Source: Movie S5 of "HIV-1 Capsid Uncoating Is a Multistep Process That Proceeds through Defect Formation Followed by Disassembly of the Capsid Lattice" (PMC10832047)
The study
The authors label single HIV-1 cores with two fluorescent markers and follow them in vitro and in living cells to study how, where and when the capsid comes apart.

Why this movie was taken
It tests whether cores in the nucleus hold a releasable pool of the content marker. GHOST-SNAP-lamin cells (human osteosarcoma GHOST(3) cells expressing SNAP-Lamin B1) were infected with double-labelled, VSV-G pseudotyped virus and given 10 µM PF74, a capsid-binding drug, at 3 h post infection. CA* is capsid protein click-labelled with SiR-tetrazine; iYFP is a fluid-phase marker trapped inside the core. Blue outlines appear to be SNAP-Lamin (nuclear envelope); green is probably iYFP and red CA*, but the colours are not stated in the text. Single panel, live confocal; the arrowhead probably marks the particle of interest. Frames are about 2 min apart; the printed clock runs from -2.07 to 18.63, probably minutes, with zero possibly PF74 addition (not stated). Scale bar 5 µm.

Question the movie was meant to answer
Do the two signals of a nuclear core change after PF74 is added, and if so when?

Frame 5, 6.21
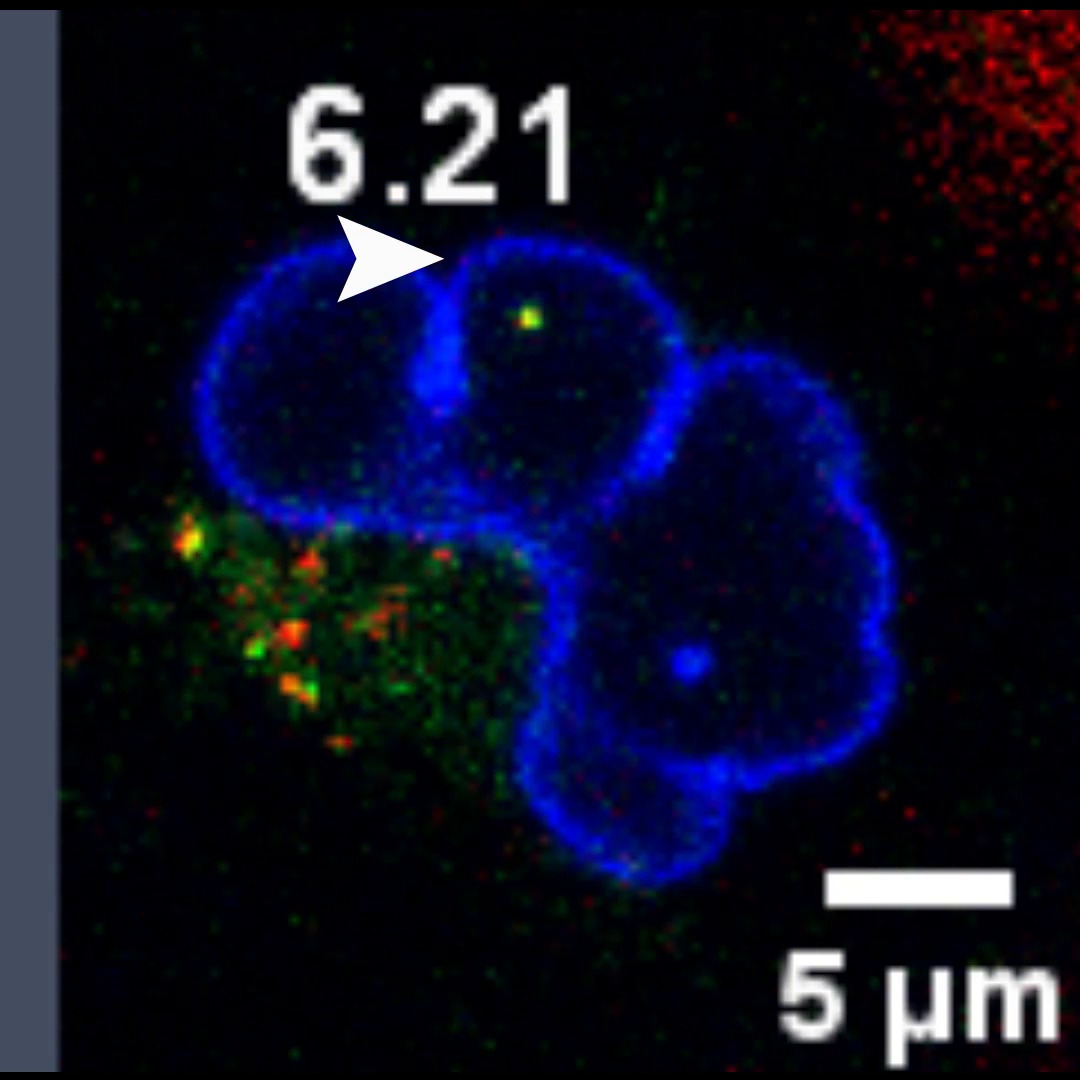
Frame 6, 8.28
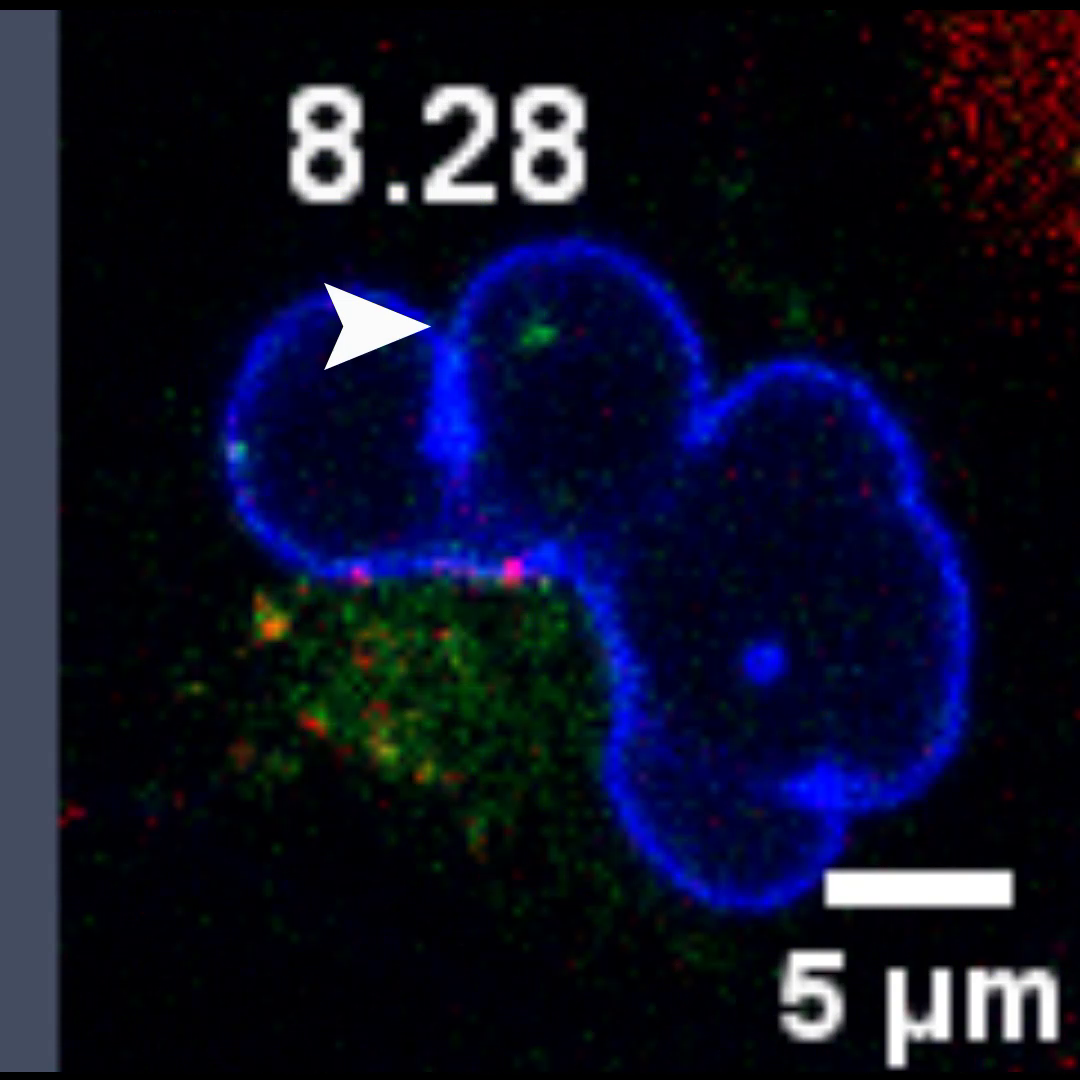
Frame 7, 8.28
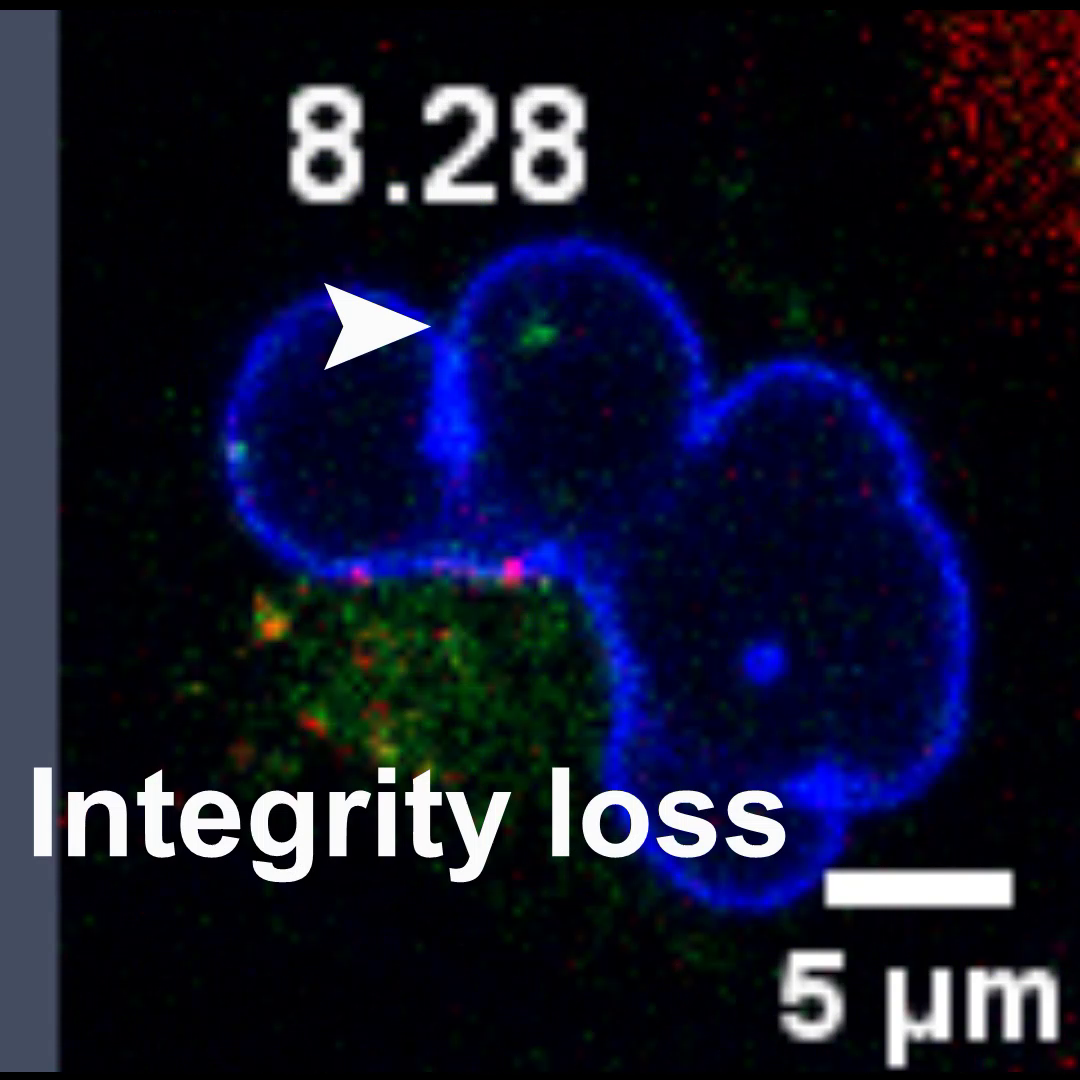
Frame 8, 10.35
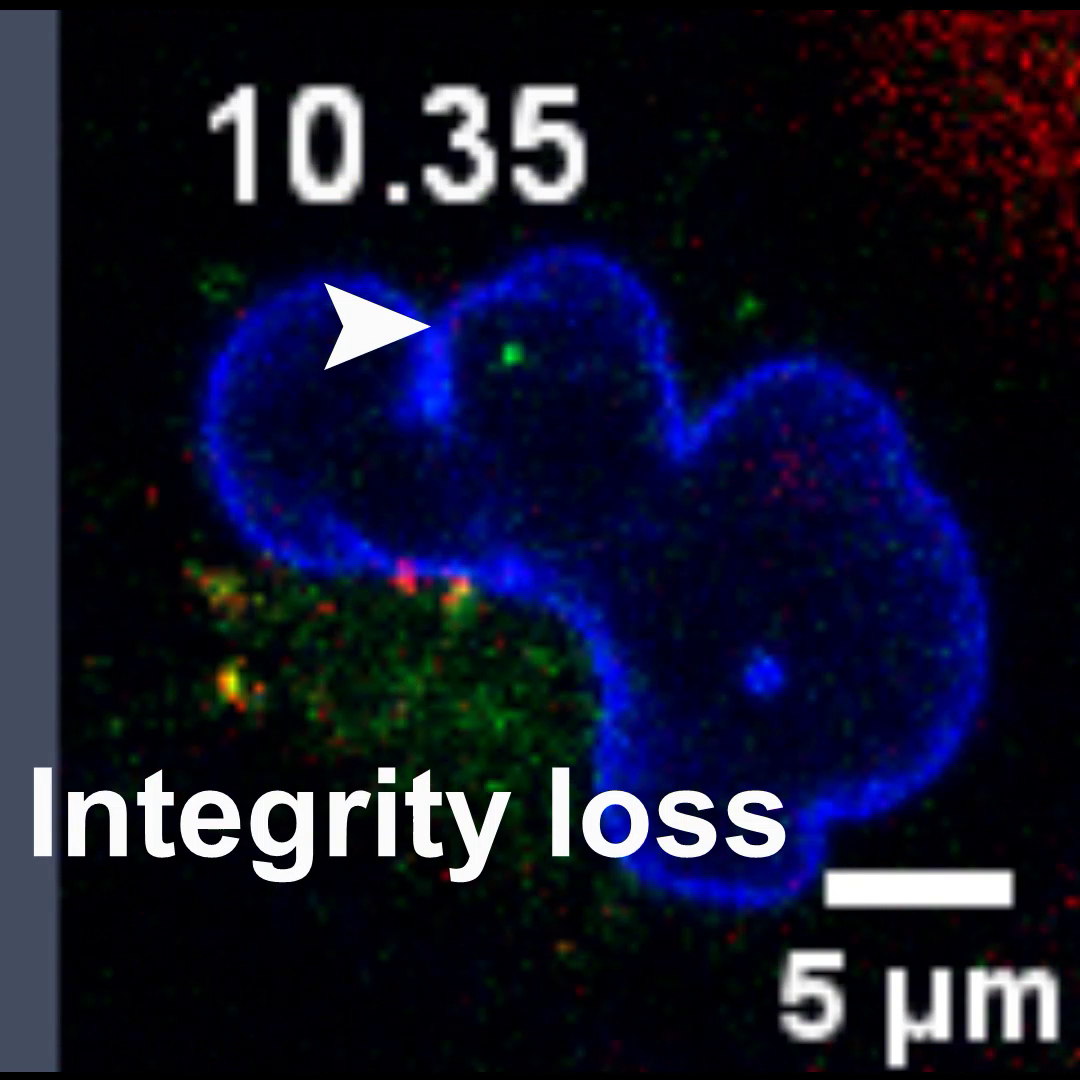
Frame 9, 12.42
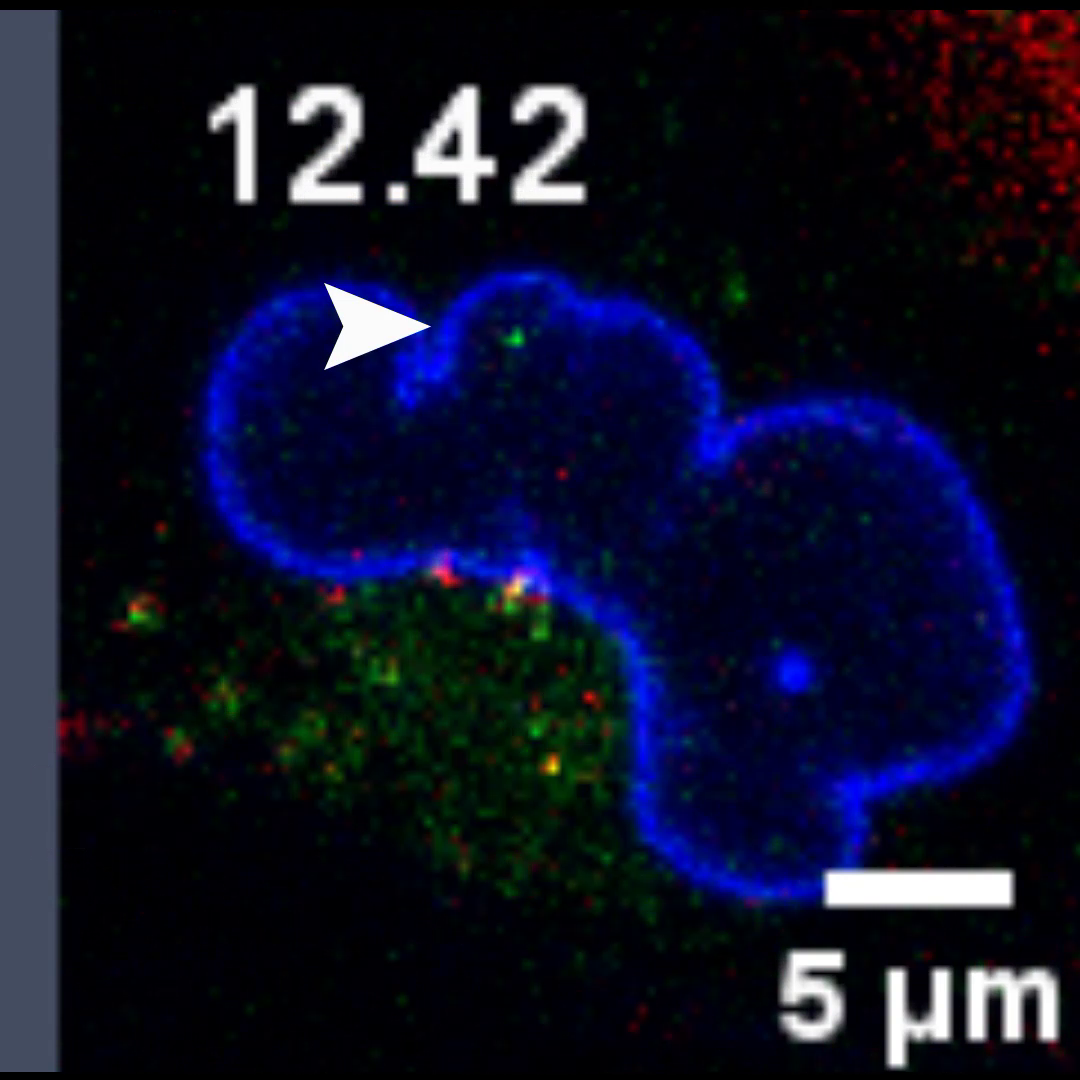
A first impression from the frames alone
CA* falls in stages after the content escapes, with a possible half-shell intermediate. Frames: iYFP is lost in one interval (6.21 to 8.28). CA* then stays bright and compact at 10.35, is about half at 12.42 and 14.49 by the earlier readings, and forms no distinct spot at 16.56 and 18.63. Inference: the opened lattice may break up in stages, for example one part of the cone going first and a second part lasting a few more minutes, rather than by steady subunit loss or sudden collapse. Established: in vitro, PF74 speeds opening but stabilises the remaining lattice, so a partly stabilised intermediate is plausible. Two points cannot establish a plateau, and focus alone has changed this signal by a fifth or more.

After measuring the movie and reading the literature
One HIV shell dims partway before it disappears
In the one drug-treated HIV core filmed, the contents escape within one frame and the shell signal then passes through about half brightness before disappearing, but two half-bright readings cannot tell a real pause from a steady fade or a change of focus.

What cannot be tested comes first. Telling a staged break-up from a steady fade needs the full depth of the nucleus, more treated cores and faster frames. The file holds one PF74-treated core and what appears to be one plane, every two minutes.

What is seen in that one core is clear in part. Its content signal (red, iYFP) holds at 45-60 units to 6.21 and is zero at 8.28. Its capsid signal (green, CA*) remains. Relative to the first five frames it reads 0.68-0.81 at 8.28, 0.74-0.85 at 10.35, 0.47-0.54 at 12.42, 0.43-0.48 at 14.49 and about 0.1 at 16.56, depending on aperture. The half-bright spots exceed empty nuclear positions, including searched ones. The first reader's intensities therefore hold, and the printed 'Capsid loss' at 14.49 precedes the disappearance shown in Fig. 5A at 16.56.

The pause does not hold up. With a narrow aperture the signal falls by a fifth between the two half-level points; with a wide one it is flat. The core varied by 14-18% before opening. A straight decline scores best of four models, clearly ahead of two drops if noise scales with brightness, but only slightly ahead of exponential, and only slightly ahead of two drops if noise is constant. Against my reading, a straight decline reproduces the near-equality at the widest aperture in only 1-9% of simulations, and the narrow-aperture trace rises from 8.28 to 10.35.

Focus remains a serious rival. A CA* spot outside the nucleus more than doubles in brightness while the core fades. That argues against bleaching of the whole channel, but it also shows that depth was changing, and the core is moving toward the rim.

No other movie has the drug. In untreated Movie S4 the readings before loss overlap both the dips of the intact core and the readings after it has gone, so it is not a repeat.

The source paper already proposes gradual capsid loss after opening, with a residue of about 33% in vitro and 1.4% per minute loss in untreated nuclei. It plots times but no intensity traces for PF74 cores. In vitro, PF74-opened capsids held their signal for at least 8 minutes or lost about 70% in 80; a later nuclear study found loss within a minute of rupture.

I conclude that partial, probably progressive loss is the likeliest account of this core (65%), focus next (25%). A half-shell intermediate is not supported.

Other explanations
1. Focus or motion makes much of the late fall (about 25%). For: nuclear shape changes, the core shifts about 60 px in the image between 12.42 and 14.49 toward the lamin rim, outside spot more than doubles, frame 8.28 smeared. Against: lamin rim stays defined near the core; the paper scores CA* loss in most of its PF74-treated cores.

2. A stable intermediate, such as a part-cone or half shell (about 8%). For: 0.47 and 0.48 at 24 px; untreated cores in vitro keep about 33% CA*; breakage into large parts under PF74 was not excluded. Against: aperture-dependent plateau; two-drop model scores below linear and exponential; two points define no level. Brightness does not report shape.

3. Sudden one-step collapse, without a focus artefact (about 2%). Against: fits worst.

4. Exit of the core to the outside spot, or lamin bleed, or channel bleaching (each below 1%). Both spots are present together at 10.35, 12.42 and 14.49; bleed measured.

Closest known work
Nearest, opened: PMC10832047 (source). Same: content loss, then gradual CA* loss with a possible metastable remnant. Left as new: only an intensity reading of one PF74-treated nuclear core, which the paper does not plot.

PMC13223229 (2026, opened). Same: content marker and GFP-CA in nuclei after PF74, with loss timed from rupture. Differs: GFP-CA loss under 1 min after rupture, against about 10 min here; its supplementary traces were not seen.

PMC6039174 (2018, opened). Same: PF74 opens capsids, lattice persists. Differs: in vitro, no drop for at least 8 min.

PMC10863983 (2024, passages opened). Same: 10 µM PF74-opened lattices lose about 70% of signal. Differs: over 80 min, in vitro.

PMC12811339 (2025, opened passages). Same: nuclear capsids altered by lenacapavir or PF74. Differs: no CA time course in what I read.

PMC8169111: title and abstract only.

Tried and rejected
Lamin bleed: no effect. Whole-channel dimming: rejected by the brightening outside spot. Core exit: rejected, both spots coexist. Colour swap: rejected from figure and legend. Aperture series: plateau is fragile. Model fits: rank linear first, weakly over exponential. Movie S4 as a repeat: withdrawn, because its partial readings overlap noise; the intact core varies by 19%. S1 and S2: viewed only, background too uneven for a reliable trace.

